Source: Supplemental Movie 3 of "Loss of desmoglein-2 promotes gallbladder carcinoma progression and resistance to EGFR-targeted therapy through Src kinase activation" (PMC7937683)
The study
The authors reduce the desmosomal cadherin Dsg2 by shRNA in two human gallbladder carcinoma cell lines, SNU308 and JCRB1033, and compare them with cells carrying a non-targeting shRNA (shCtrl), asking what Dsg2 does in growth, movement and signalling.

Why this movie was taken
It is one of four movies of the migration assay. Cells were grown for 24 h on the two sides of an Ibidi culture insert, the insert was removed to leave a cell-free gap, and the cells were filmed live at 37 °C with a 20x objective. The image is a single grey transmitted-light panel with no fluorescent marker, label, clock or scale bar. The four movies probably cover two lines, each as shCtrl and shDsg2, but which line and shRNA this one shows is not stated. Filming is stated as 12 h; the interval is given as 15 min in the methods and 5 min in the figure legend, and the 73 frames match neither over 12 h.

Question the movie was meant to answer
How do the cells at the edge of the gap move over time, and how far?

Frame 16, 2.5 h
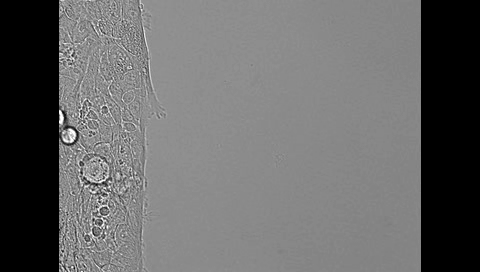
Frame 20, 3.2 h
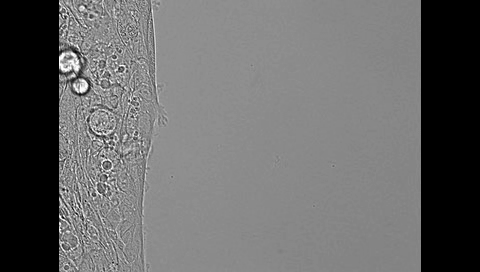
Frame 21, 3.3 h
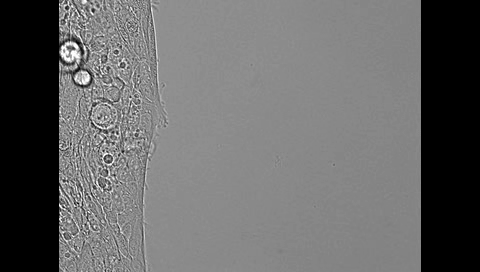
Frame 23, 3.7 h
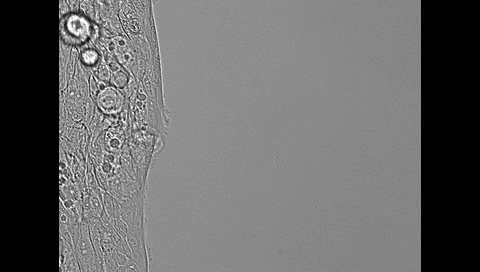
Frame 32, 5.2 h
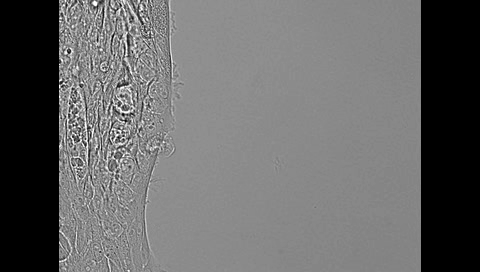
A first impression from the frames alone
The row is pulled apart along its length just before the whole stream reverses. Seen: from about 1.7 to 3.3 h the small refractile cell and the granular round cell travel away from the notch as a pair, with near-constant spacing. From 3.3 h the spacing grows and by 4.7 h is roughly double, read by eye from the contact sheets. In the same period the granular cell slows to a stop. A translucent sphere and bright strand between them narrow to a thin line by 5.2-5.3 h, then the granular cell moves back. Inference: local stretch builds up before the reversal, as expected if the connected row loads elastically, through junctions and possibly keratin, and is then pulled back or outcompeted by followers. The notes record the reversal but not this preceding strain, which gives a measurable link to desmosome mechanics.

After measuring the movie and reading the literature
Neighbouring cell lanes slide before the stream reverses
In the single reversal filmed, two landmark cells behind the edge drift apart before the cell stream turns round, mainly because they sit in neighbouring lanes moving at different speeds; lengthwise stretching shows up across the field only as the turn-round passes, and no spring-like recoil is seen.

What cannot be tested comes first. This is one pair of cells in one reversal; none of the three other movies contains a reversing stream. No force was measured, and the reversal starts outside the field. Cause, elasticity and any role of Dsg2 are therefore untested.

The cells behind this wound edge mostly stream along it, first towards the top of the image, then, from about frame 30, back again. The first reader noticed that a small bright cell and a granular round cell following it separate before the turn, and read this as a connected row being stretched.

The separation is real: 41 px at frame 20, 73 at frame 28, 103 at frame 34, while the granular cell stops at frames 28-29 and then moves back. The translucent sphere beside it later narrows to a wedge.

But the two cells are not in one row. The bright cell lies about 20-25 px deeper, and speed falls from the deep lane to the border. In frames 22-28 the deep lane ran ahead in 6 of 6 intervals at the granular cell's level and in 19 of 19 rows, whereas only 3 of 9 columns lengthened. Sliding between lanes gives 22-25 px, lengthening about zero, of 31 px tracked. In frames 28-34 the same measure finds 15-21 px of lengthening, and 9 of 9 columns lengthen, so it can detect stretch.

That stretch has a simple cause in the motion. The reversal enters at the trailing end near frames 26-28 and reaches the top near 32; cells behind turn before those ahead. The spacing does not spring back when the granular cell turns. It shortens slowly after about frame 41, which fits the faster deep lane but does not rule out slow relaxation.

Several results went against this reading. Some 7-11 px before the turn are unassigned. Three columns lengthen before it, and the rear of the field already does so by frames 25-27. Unmasked motion showed 1.4-1.6x lengthening. The bright cell changes abruptly at frames 25-26, so it may be dying and is a doubtful marker later.

The paper plots only start-to-end distance; Figs S4 and S9 show other assays. The nearest opened paper, PMC4109844, reports stretch waves running inward from a wound; shear between streams is also published. A Dsg2 sensor did not change significantly at 22% stretch in other cells, so no desmosome load follows. What is left is one modest instance, and a warning that spacing between two cells is not strain.

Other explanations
1. Elastic loading of a connected row, then pull-back (first reader), about 12%. For: spacing grows before G turns; bright strand thins; some columns lengthen before reversal; lengthening accompanies the turn. Against: lengthwise term near zero between the pair in frames 22-28; spacing keeps growing after G turns (73 px at frame 28, 103 at 34), not recoil. Later slow shortening (about 108 px at frame 37-41 to about 85 at 50; R's identity uncertain) would suit slow relaxation, but also the faster deep lane. No force data, so not excluded.
2. R is loose or dying above the sheet and drifts by itself, about 10%. For: refractile; changes abruptly at frames 25-26 (bright pixels 88 to 53, dark 54 to 19), then an irregular clump; could account for the unassigned px. Against: masked sheet beside it moves at nearly its speed (-6,-12,-6,-6.5 against -6,-11,-7,-7, frames 24-27). Identity after frame 28, near the image border, is insecure.
3. Drift or tracking artefact, about 3%: cannot give opposite velocities within one frame (interval 29, -2 to +5 px).
A push from cells below the field as the trigger is compatible with any of these and untestable here.

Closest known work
Nearest: PMC4109844 (opened by passages): wound-assay tumour and epithelial cells; waves of acceleration and stretching, measured as a velocity gradient, followed by a wave of directionality. Same: strain rate from velocity, propagating change. Differs: waves run inward from the wound; the passages read show no reversal along the edge. Left as new: one edge-parallel reversal front with lane shear before it.
PMC5990758 (opened by passages): MDCK strips, backward velocity waves, strain-polarity coupling; reversal only in the moving frame. Differs: motion toward the free edge.
PMC9120158 (opened by passages): antiparallel endothelial streams with high shear at stream borders, single cells reversing. Differs: grooved substrate, opposite-running lanes.
PMC6070948 (opened by passages): Dsg2 tension sensor, no significant change at 22% static stretch in epithelial cells; so spacing cannot be read as desmosome load.
PMC11459176 (not opened; abstract opening only): model of shear-aligning flow with intercellular friction.

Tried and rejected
Unmasked sheet motion reproduced both cells' positions and showed 1.4-1.6x lengthwise stretch; its windows included the bright cells and smoothed across lanes, and masking with lane separation reduced it to near zero between the pair, though 3 of 9 columns still lengthen. Tracks of the larger refractile cell, and of R beyond frame 30, jumped to the image border and were not used. The 'P blob' track locked onto sheet texture. Gap dirt as drift fiducial failed, being the same in Movie 4.

